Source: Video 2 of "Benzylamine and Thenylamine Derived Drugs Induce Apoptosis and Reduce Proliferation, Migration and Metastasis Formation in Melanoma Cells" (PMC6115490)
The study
The authors test a small series of candidate anti-tumour compounds, with F10503LO1 (a benzylamine derivative) as the lead molecule, on mouse (B16F10) and human (MalMe-3M) melanoma cell lines in culture, and on melanoma tumours in mice.

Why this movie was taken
It belongs to the cell motion experiments, in which cultured melanoma cells were filmed in a Cell Observer microscope. A companion video shows B16F10 cells. Here the cells are MalMe-3M, a human melanoma line with wild-type BRAF and p53 according to the authors. The first and last frames are labelled "MalMe 200 nM", taken to mean 200 nM F10503LO1; the label does not name the drug. The image is a single greyscale transmitted-light field, with no fluorescent marker mentioned. Frame interval, total duration, time of drug addition and scale are not given. Many frames are repeats; whether other conditions appear in between is not known.

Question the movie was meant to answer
How do MalMe-3M cells move and behave over time in the presence of the drug at this dose?

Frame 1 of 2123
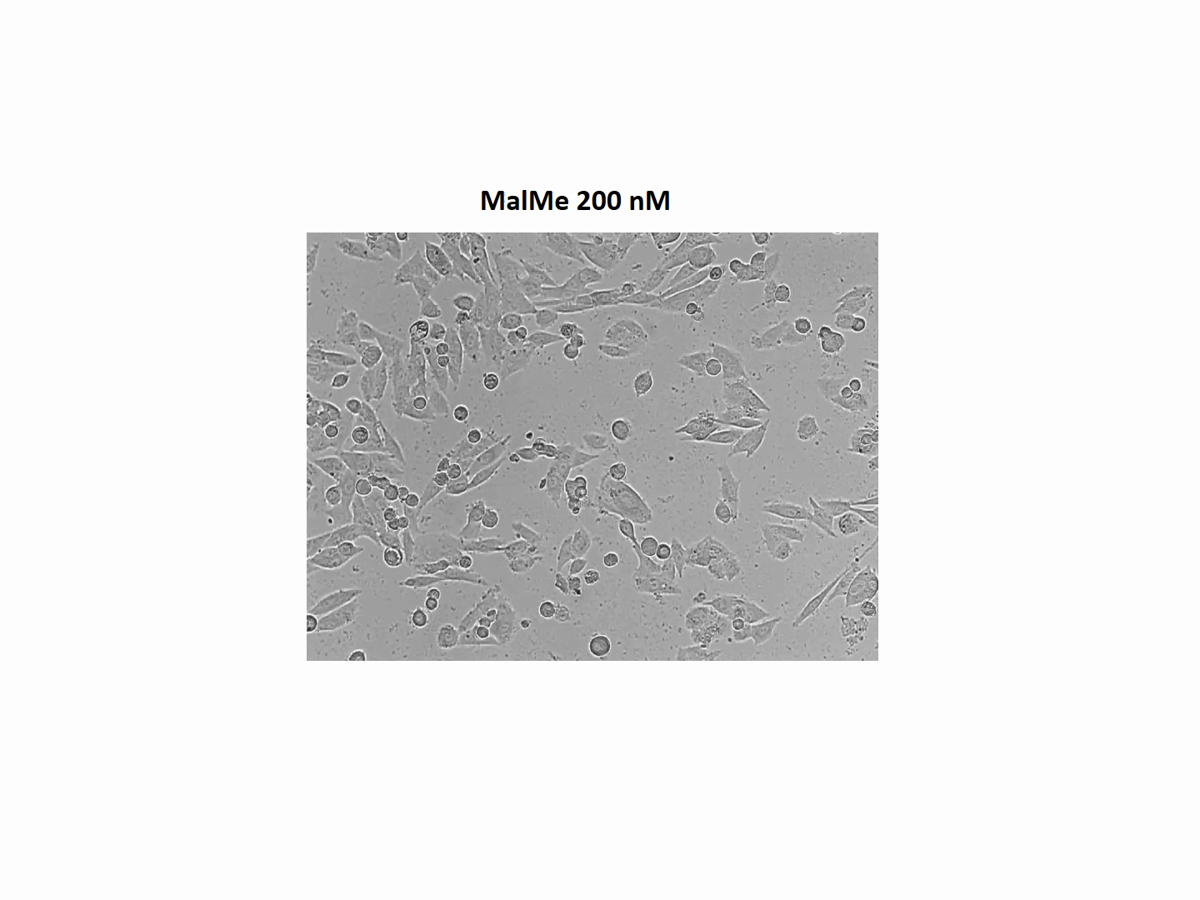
MalMe-3M human melanoma cells grow here as an adherent, sub-confluent culture. A melanoma cell normally grips the substrate through integrin-based adhesions, pushes its front out with actin polymerisation and pulls its rear in with actomyosin. It lets go and rounds up to divide, but also when it is dying or poorly attached. The experiment asks whether these behaviours, crawling above all, persist in what is presumably 200 nM F10503LO1.

At this moment most cells are attached and spread. Many are spindle-shaped or polygonal, with tapered ends that suggest a polarised, potentially motile state, and some line up in strands and loose patches, leaving open substrate to move into. A few are very broad and flat, perhaps enlarged or polyploid cells.

A sizeable minority are round and dark-edged, single or in small clusters, often resting on spread neighbours. So many are unlikely all to be in mitosis; some are probably loosely attached or dying, and the shrunken, granular bodies and scattered particles fit cell debris. Without a marker, shape alone cannot separate these fates. Because the time of drug addition is unknown, the rounding cannot yet be credited to the compound: this frame is the reference for what follows, and one still image says nothing about speed.

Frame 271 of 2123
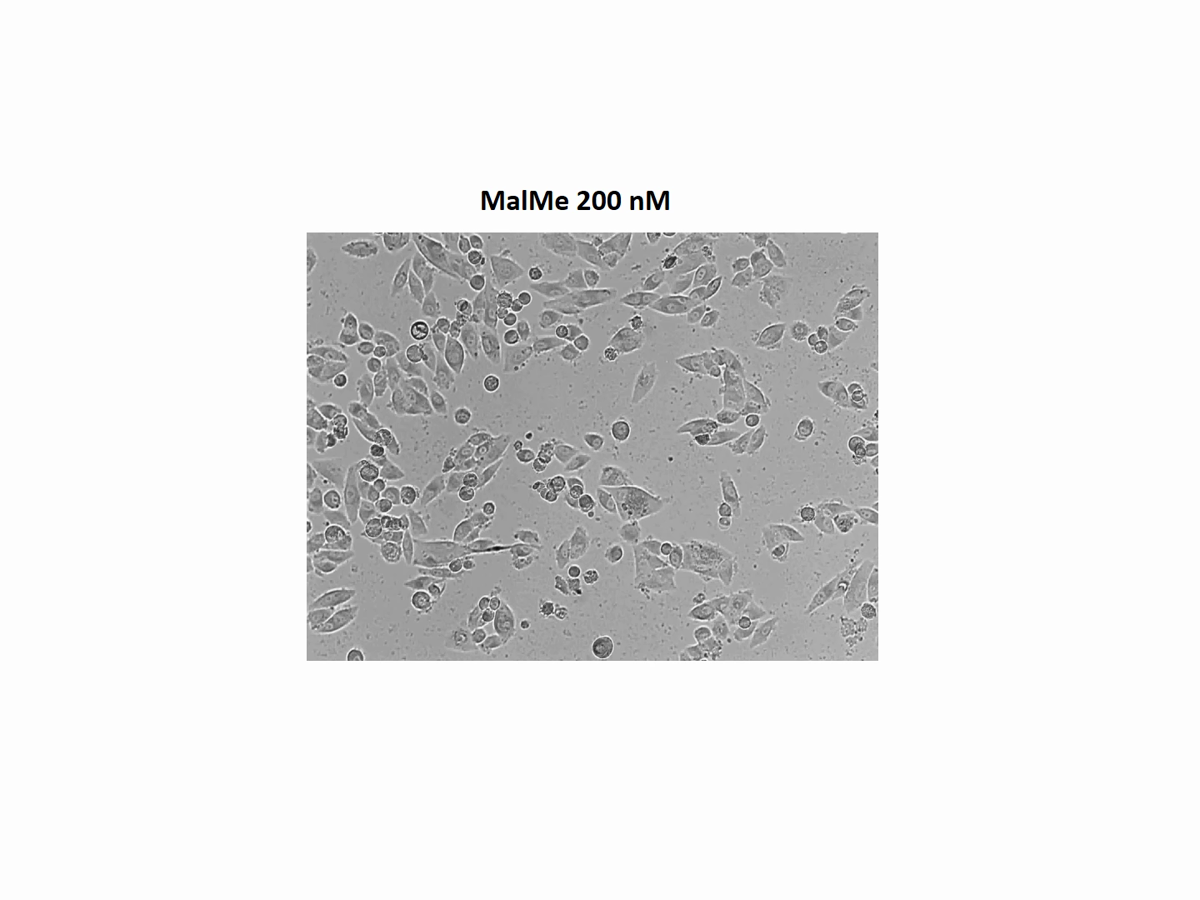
The MalMe-3M cells are both dividing and remodelling their shape in place. At least three rounded cells cleave into two: one above the right-hand clusters near frame 70, one within them near frame 125 and one at the upper strand near frame 253, so mitosis and cytokinesis still run to completion in some cells. The first pair flattens into a thin sheet by the end, as daughters do when they rebuild integrin contacts.

The strand along the upper edge of the open gap breaks into shorter, separate spindles, and cells in the left-hand patches become compact and sharply outlined. Cells still cover about as much substrate as at the start, so their smaller size probably reflects division and sharing of space as well as actomyosin contraction.

Spreading is active too: a lens-shaped cell in the gap flattens into a pale spindle, and the large central cell stays spread while changing outline. A broad cell at lower left holds a thin process that darkens along its length. Yet most patches keep their places and the gap is not colonised.

Several isolated round cells stay round throughout, which suggests poor attachment, death or mitotic arrest, and a large ball at the upper strand turns knobbly at the end, which favours death. Without an untreated control, drug effect and culture stress cannot be told apart.

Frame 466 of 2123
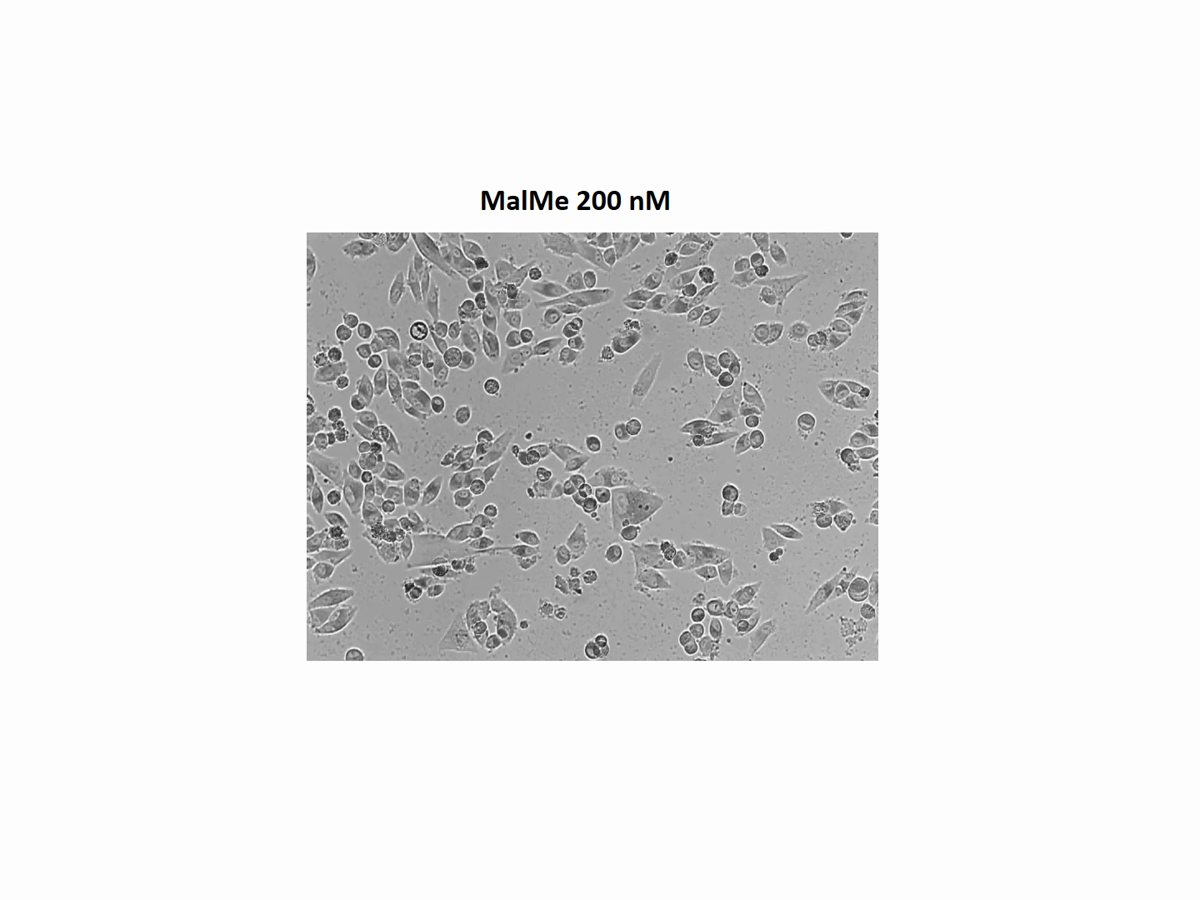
Cell division continues in the presumed drug, so the cycle is not uniformly blocked. The large, isolated round cell near the bottom edge cleaves near frame 300 into a large and a small body, and one below the central gap splits near frame 340 into an equal, touching pair. Both stand on open substrate, so cytokinesis is likelier than a neighbour arriving, and these two had been in mitosis rather than dying. A large ball in the left-hand patch also divides near frame 445. The bottom cluster seems to contain three bodies by the end, perhaps a multipolar division or blebbing.

Most products are still round, although daughters usually rebuild adhesions and respread; one daughter below the gap is already flattening and shows its nucleus. Elsewhere rounding continues: the arched group right of the gap loses its spread upper cells, a lone spindle below that group rounds up late, and a very broad cell at the right edge draws up into a large ball. Darker, granular clumps at left suggest ongoing death.

Spreading is not lost everywhere. The gap's spindle lengthens and a cell at lower left flattens, but the gap stays largely open, so net migration remains small.

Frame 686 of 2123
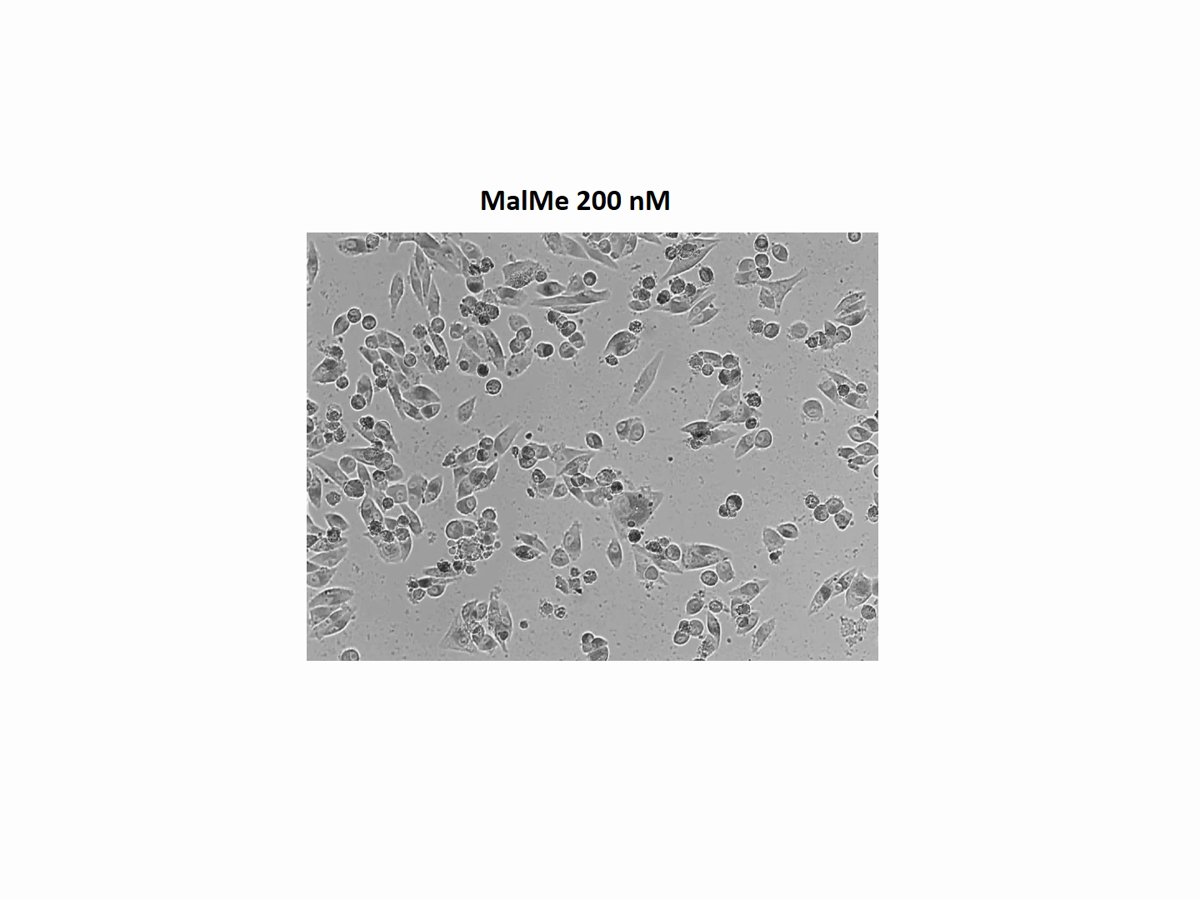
Individual MalMe-3M cells are now diverging: some rebuild adhesions while others collapse and probably die. Below the central gap, the daughter pair flattens and widens against one another, with a nucleus becoming visible in each. Two isolated round cells also regain tapered, spread outlines, one left of the gap by mid-interval and one below the large central cell later, so rounding is not always terminal. Fresh integrin contacts and actin-driven spreading probably underlie it.

The very large round cell at the right edge stays a ball for most of the interval, then respreads as one cell with no visible cleavage. Mitotic slippage, in which an arrested cell leaves mitosis without cytokinesis (PMC6274067), would fit, but so would a reversible loss of adhesion.

The broad lower-left cell keeps its long process for most of the interval, then near frame 660 abruptly loses both; a cluster of rounded, bubble-like bodies occupies its place. Sudden detachment with actomyosin-driven blebbing, as in apoptosis, is likely, though overlying cells may contribute to the cluster. The round neighbour below the central cell turns dark and granular, also suggesting death.

The gap's spindle barely moves and the gap stays open, so recovered spreading has not restored appreciable migration.

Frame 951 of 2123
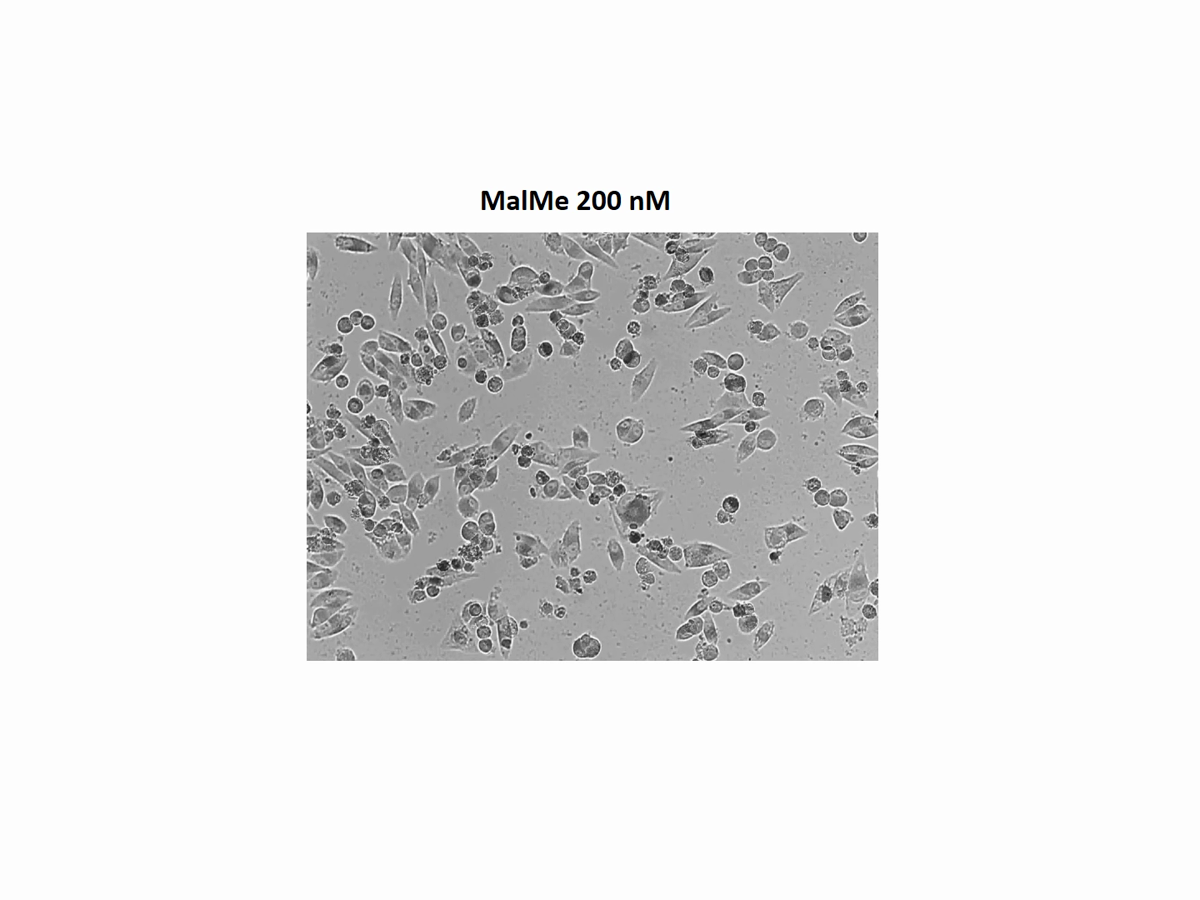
The MalMe-3M daughters below the central gap settle into a tight, flattened doublet. They press together into one nearly round outline, but each keeps a nucleus, and the line between them, faint in mid-interval, is distinct again at the end. Cytokinesis therefore probably held, and close apposition, not fusion, explains the merged look. The three-lobed cluster at the bottom edge packs more tightly but keeps its clefts.

Other cells die. A large, flat cell in the left-hand patch rounds near frame 770, stays a smooth ball for about 100 frames, then near frame 915 shrinks into a blebbing, granular body. Death out of a prolonged mitosis would fit; apoptosis that began with rounding would too. The bubbly cluster at lower left shrinks, probably as dying cells break up.

The large central cell starts to withdraw: its body thickens and darkens into a disc while thin, angular margins still grip the substrate. The two-bodied cell group left of the gap's spindle also pulls in its edges and darkens.

Re-attachment continues: the small round cell beside the doublet tapers and joins the neighbouring patch, and rounded cells at the right edge become spindles. The gap's spindle hardly advances, so cells change shape and fate far more than position.

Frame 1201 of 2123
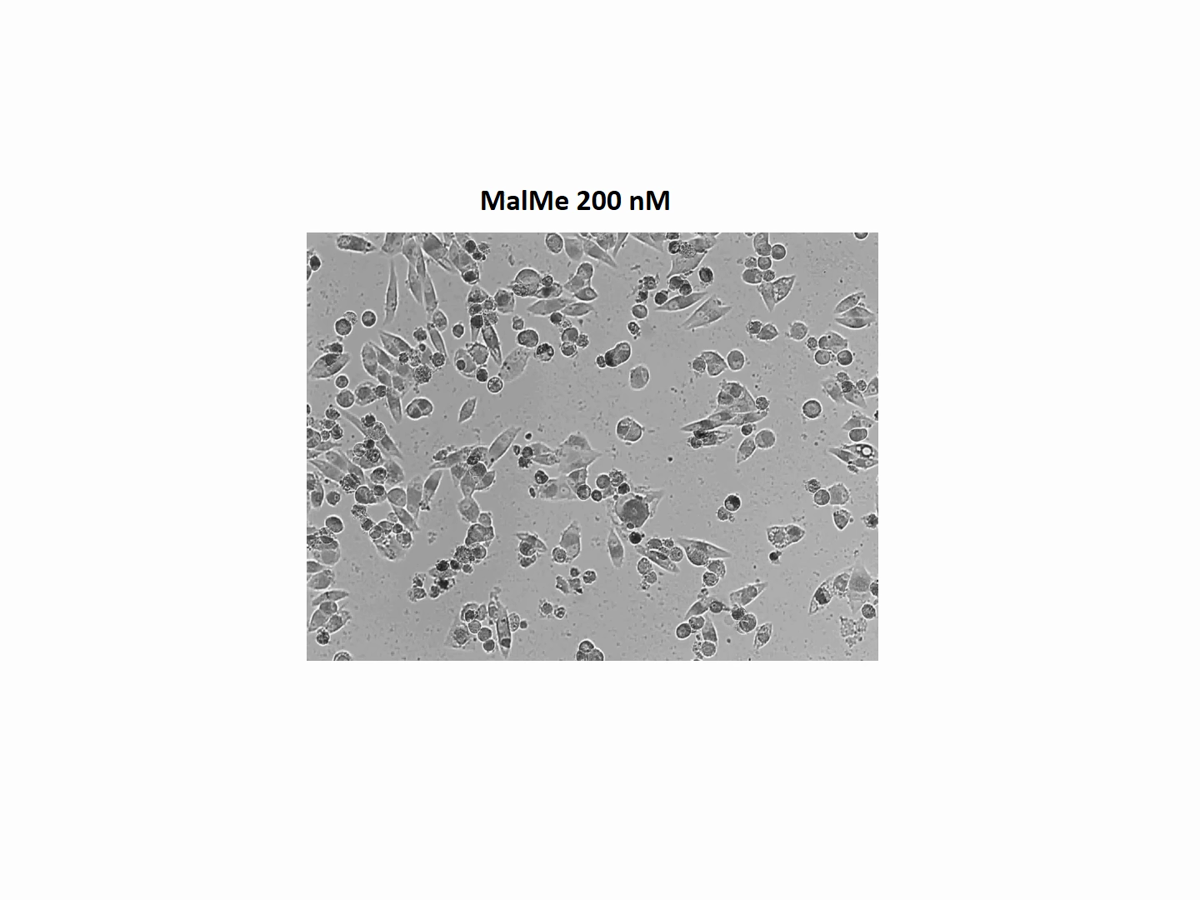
The MalMe-3M cells continue to trade spread for rounded shapes with little travel, so adhesion and cortical tension probably remain poorly balanced. The spindle at the upper right of the gap loses its tapered ends by mid-interval and becomes a stubby oval without relocating. Near the right edge, a spread cell contracts late into a compact, lobed body, and broad cells at lower left narrow or round up. Rounding for mitosis, weakened integrin adhesion and early death all remain possible.

Protrusion persists: the upper-left spindle lengthens and a cell just below the gap flattens into a broad, angular sheet, showing that actin-driven spreading still works locally. In the arched group, a dark, rounded cell lowers itself onto the sheet below it and resolves into two bodies with a clear boundary by about frame 1120, probably a late division whose daughters re-attach.

The bottom-edge cluster looks like one smooth oval in mid-interval, then shows three bodies again, so its cells were probably stacked over one another. The doublet below the gap keeps its dividing line and two unlike halves, as expected of separate daughters. The gap's small spindle barely moves, and the gap remains uncolonised.

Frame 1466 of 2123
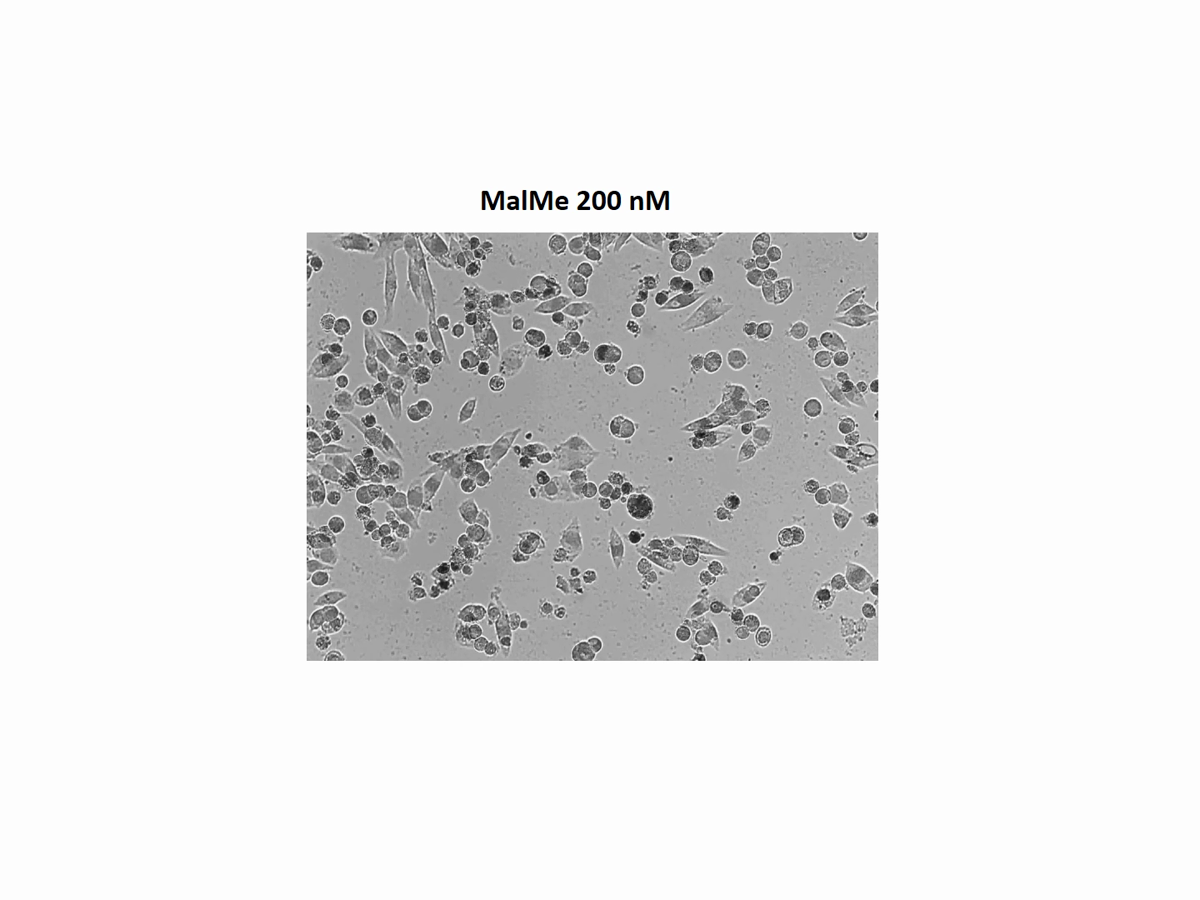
The largest spread cell in the culture, whose body had already thickened behind thin, angular margins, now loses its adhesions and collapses. Near frame 1253 it abruptly drops those margins and becomes a compact, dark, coarsely granular ball, then stays that way without dividing or respreading. Condensation and surface blebbing in apoptosis are likely, perhaps after failed divisions left it polyploid; a prolonged mitotic arrest could look similar without a DNA marker.

Smaller cells follow the same route more gradually. Spread cells along the top edge and in the upper-right cluster round up, and a flattened cell at lower right becomes a ball, so loss of substrate grip is spreading even to cells that had resisted it.

Adhesion is not abolished: the long spindles at upper left stay extended, and the gap's small spindle keeps its shape but hardly moves. The doublet below the gap draws in and rounds, its boundary briefly faint and then clear, with one half darker and more granular than the other. The two daughters thus stay joined but separate, and may be faring differently.

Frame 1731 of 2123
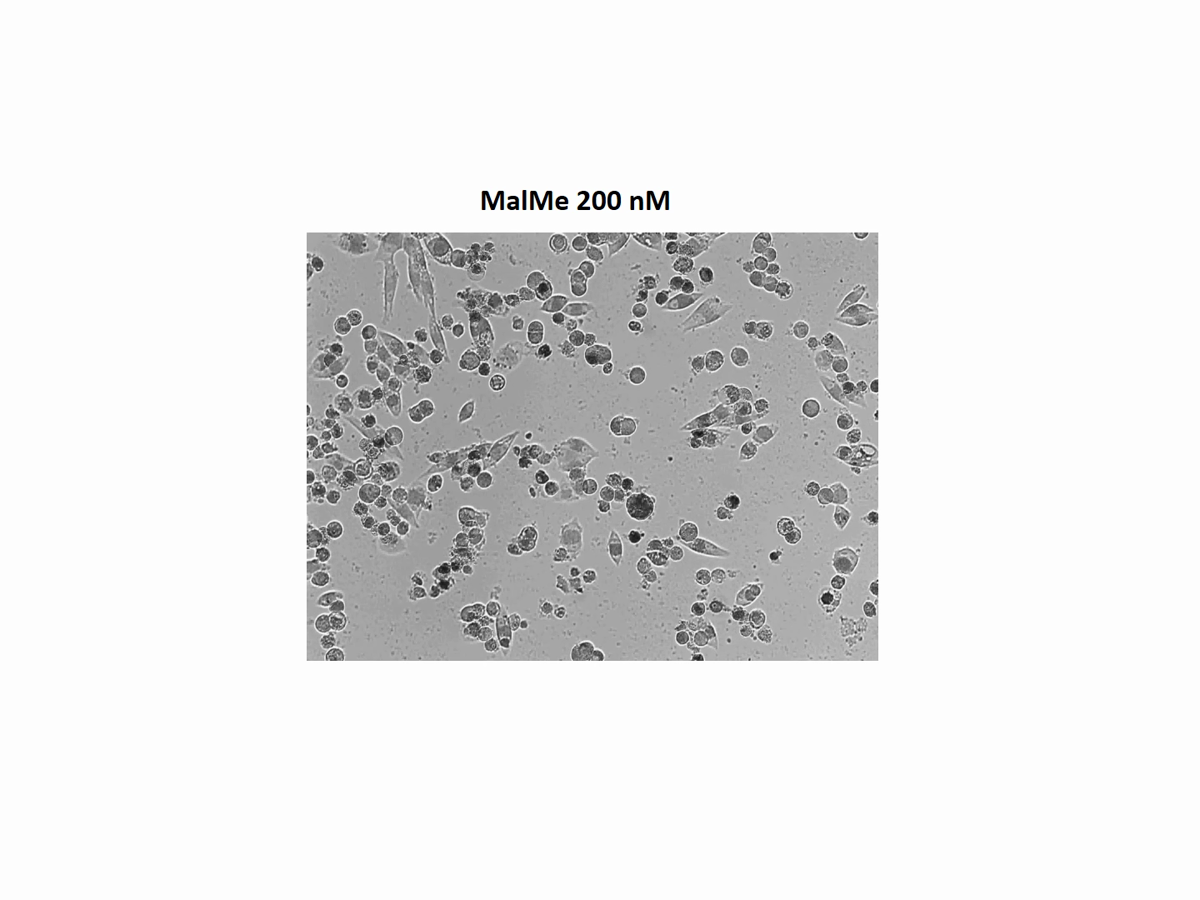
The culture is shifting further from spread to round cells, now mainly by gradual loss of adhesion rather than abrupt collapse. In the left-hand patches, several tapered cells retract and are replaced by crowded balls. In the arched group right of the gap, the upper spread cell gives way to round, granular bodies. Below the giant cell, one of two neighbouring spindles draws in to a compact, granular body by mid-interval while the other keeps its taper, so detachment is decided cell by cell. A smooth ball that lay against the surviving spindle slips across it to the far side, which shows how weakly such round cells are held.

The collapsed giant cell neither divides, respreads nor breaks up. Its lasting dark, granular state makes death likelier than a transient mitosis, though prolonged arrest remains possible. The doublet below the gap stays rounded with a clear line between its two halves, and the bottom-edge cluster keeps its separate lobes.

The upper-left spindles still hold their long processes, so some integrin grip survives. Even so, the gap's small spindle stays put and nothing colonises the gap: these cells can keep a polarised shape without productive crawling. Without a control, drug and culture stress cannot be separated.

